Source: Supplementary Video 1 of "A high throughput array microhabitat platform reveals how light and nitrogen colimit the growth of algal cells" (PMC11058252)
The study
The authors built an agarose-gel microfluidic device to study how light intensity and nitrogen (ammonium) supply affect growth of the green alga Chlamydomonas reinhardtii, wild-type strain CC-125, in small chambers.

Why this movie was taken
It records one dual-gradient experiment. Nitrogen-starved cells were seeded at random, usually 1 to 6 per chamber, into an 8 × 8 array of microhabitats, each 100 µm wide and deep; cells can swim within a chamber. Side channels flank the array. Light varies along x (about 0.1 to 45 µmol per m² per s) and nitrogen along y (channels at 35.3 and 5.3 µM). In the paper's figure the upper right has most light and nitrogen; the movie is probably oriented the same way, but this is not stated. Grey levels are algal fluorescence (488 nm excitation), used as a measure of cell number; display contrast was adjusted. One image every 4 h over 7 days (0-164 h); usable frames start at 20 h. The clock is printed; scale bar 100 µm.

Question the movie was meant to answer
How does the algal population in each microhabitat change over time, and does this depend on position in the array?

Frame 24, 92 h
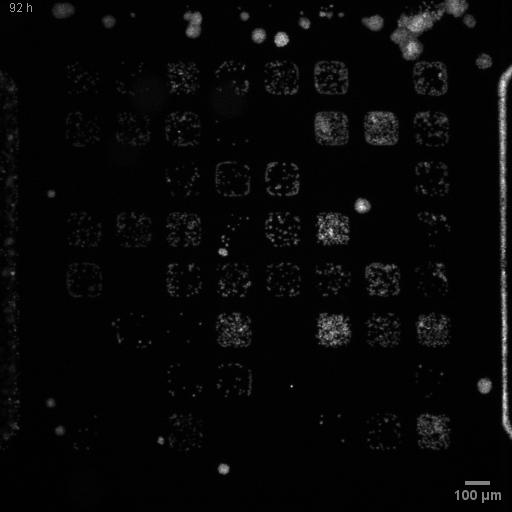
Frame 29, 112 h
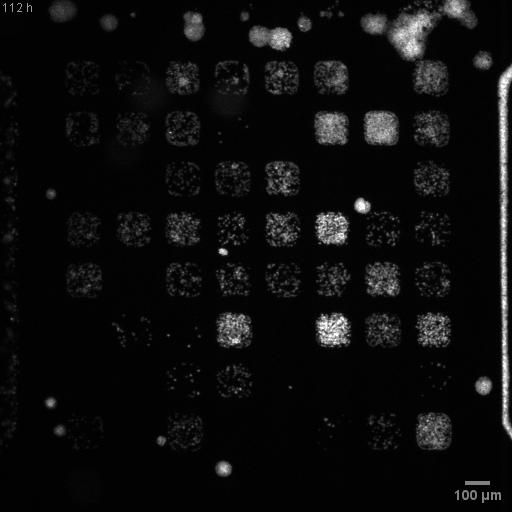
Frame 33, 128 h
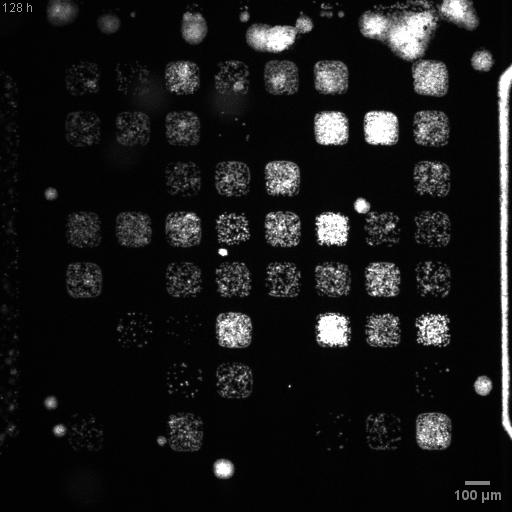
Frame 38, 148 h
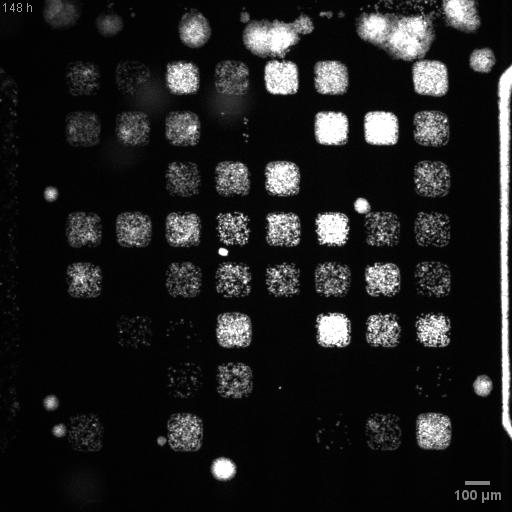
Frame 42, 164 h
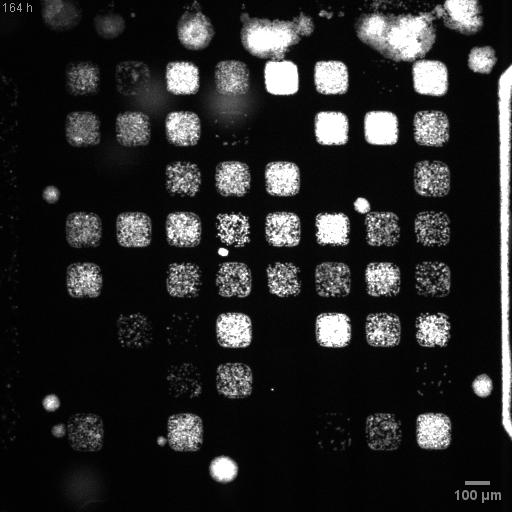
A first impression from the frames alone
Late arrivals catch up with residents founded days earlier. Seen: chamber 7, colonised near 96 h, looks at least as bright as its far-right neighbour by 164 h, although that neighbour held cells from the start. Chamber 4, colonised near 80 h, looks similar to its row neighbours by about 128-152 h. Inference: either immigrants keep entering, or cells from an established colony grow faster than the residents, whose slow growth would then reflect lineage history, lag or crowding rather than place. Either reading weakens position as the main explanation.

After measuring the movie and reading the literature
Gel colonies fill two empty chambers late
Two of 17 chambers that began empty were filled days later by algae from colonies growing in the gel wall, and one of the two modestly overtook a neighbour seeded at the start, probably because many cells arrived at once.

The two tests that would settle the cause, counting entries at the contact point and measuring growth with entry stopped, cannot be run on one scaled movie with 4 h frames. The cause of the catch-up is therefore inferred.

Random seeding leaves chambers empty and traps some cells in the gel. Here 17 of 64 chambers show no founder. Two fill later, chambers 4 and 7 of row 4, and both touch a wall colony; the other 15 stay essentially dark. Chamber 4 gains its first cells at 80 h and chamber 7 at 96 h, in trails leading from the colony. That invasion is seen.

Catch-up with the named neighbour holds in 1 of 2 pairs. Chamber 7 passes chamber 8 at about 120-124 h and ends 1.13-1.32 times as bright, according to the box used. Chamber 4 remains below chamber 5, at 0.56 at 128 h and 0.74 at 164 h, and clipping in chamber 5 makes these upper estimates.

Chamber 7 received about 18 cells in one 4 h interval, when chamber 8 held 11-12. Four days' precedence was thus worth little. Early slopes in both late chambers are reached by only 1 of 39 control chambers, as entry of more cells would give. Several measurements leave the reading open. Later slopes remain above the control median, and at matched brightness chamber 4 outgrows all 19 comparison residents and chamber 7 most of them. Longer influx or faster division could each do that. Colony A stops enlarging while it feeds chamber 4, but colony B keeps growing. Chamber 8's pause, 0.22 per day over 72-100 h, becomes 0.74 if counted from 48 h, and it is 6th of 16 one-founder chambers at 116 h. It is not a clear slow-growth outlier.

The claim that position matters less is not supported along the light axis: founder-normalised brightness rises with column (Spearman 0.65, n=42; 0.63 without colony-contact chambers). It shows no relation with row, the nitrogen axis (-0.07). Founder number and position together explain 61% of variance, against 28% and 37% alone.

The source Methods say that chambers invaded by gel-trapped cells were omitted. The cause is known to the authors, and by their rule these chambers do not enter the fits. The figures I opened show other array occupancies or pooled rates, so the overtaking is not plotted there. What remains is a small, single-pair time course.

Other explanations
(1) Colony-derived cells divide faster than residents: about 20%. For: the matched-brightness slopes above (n=2). Against: 9-frame maxima of 1.56 and 1.40/day are not clearly above 1.52 in row 2 chamber 7, and in the 20-45 brightness band chambers 4 and 7 run 1.11 and 1.05 against 1.08 and 1.18 in chambers 5 and 6 and 0.75 in chamber 8. Not separable from influx here. 
(2) Residents slow down with crowding or late culture: a contributor, since slopes fall with brightness in most chambers; narrows chamber 4's gap but does not explain chamber 8's pause at about a dozen cells. 
(3) A slow founding lineage in chamber 8: about 10% as the main cause. The pause is window-dependent, and chamber 8 is 6th of 16 among one-founder chambers. 
(4) Glow or brighter cells: about 5%. Spots and wall controls speak against glow, but spot counts level off near 35, so later brightness per cell is untested. 
(5) Position unimportant: not supported for the light axis. Founder-normalised brightness at 116 h rises with column (Spearman 0.65, n=42; 0.63, n=39 without colony-contact chambers; 0.51, n=44 without a brightness cut). Against a general position effect: no relation with row, the nitrogen axis (-0.07, p 0.66; 0.06 without contact chambers). R2 for founders, position, both: 0.28, 0.37, 0.61, falling to 0.26, 0.31, 0.56.

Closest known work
Nearest: PMC11058252 (source, opened): same cause, gel-trapped cells growing into chambers, treated as an exclusion. Left as new: only the time course, burst size and overtaking in one chamber pair. PMC4356620 (opened, passages): isogenic Chlamydomonas from one or few cells includes slow-growers, while about 100-cell drops are homogeneous; no immigrants, and chamber 8 is only weakly such a case. PMC10117806 (opened, passages): lag falls with inoculum size in Pseudomonas droplets; same principle, other organism. PMC12306439 (opened, passages): Chlamydomonas colonies under agarose, motility suppressed, local gel lifting lets cells swim; no chamber invasion. PMC10696051 (not opened, abstract only): inoculum size and variable growth in bacteria.

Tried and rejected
Colony glow as the source of the match: 2-4 grey levels at the wall control. Brightness change between frames: corrected by the median residual of 31 chambers. Parity of chamber 4 with chamber 5: not reached. Chamber 8 as a clear slow-growth outlier: rejected after varying the window and comparing 16 one-founder chambers. Influx ending by 108 h: withdrawn, later slopes stay high. Colony shrinkage as general evidence of export: fits colony A, not B. Row 8 chamber 1 as a repeat: it had a founder and shows no entry trail.

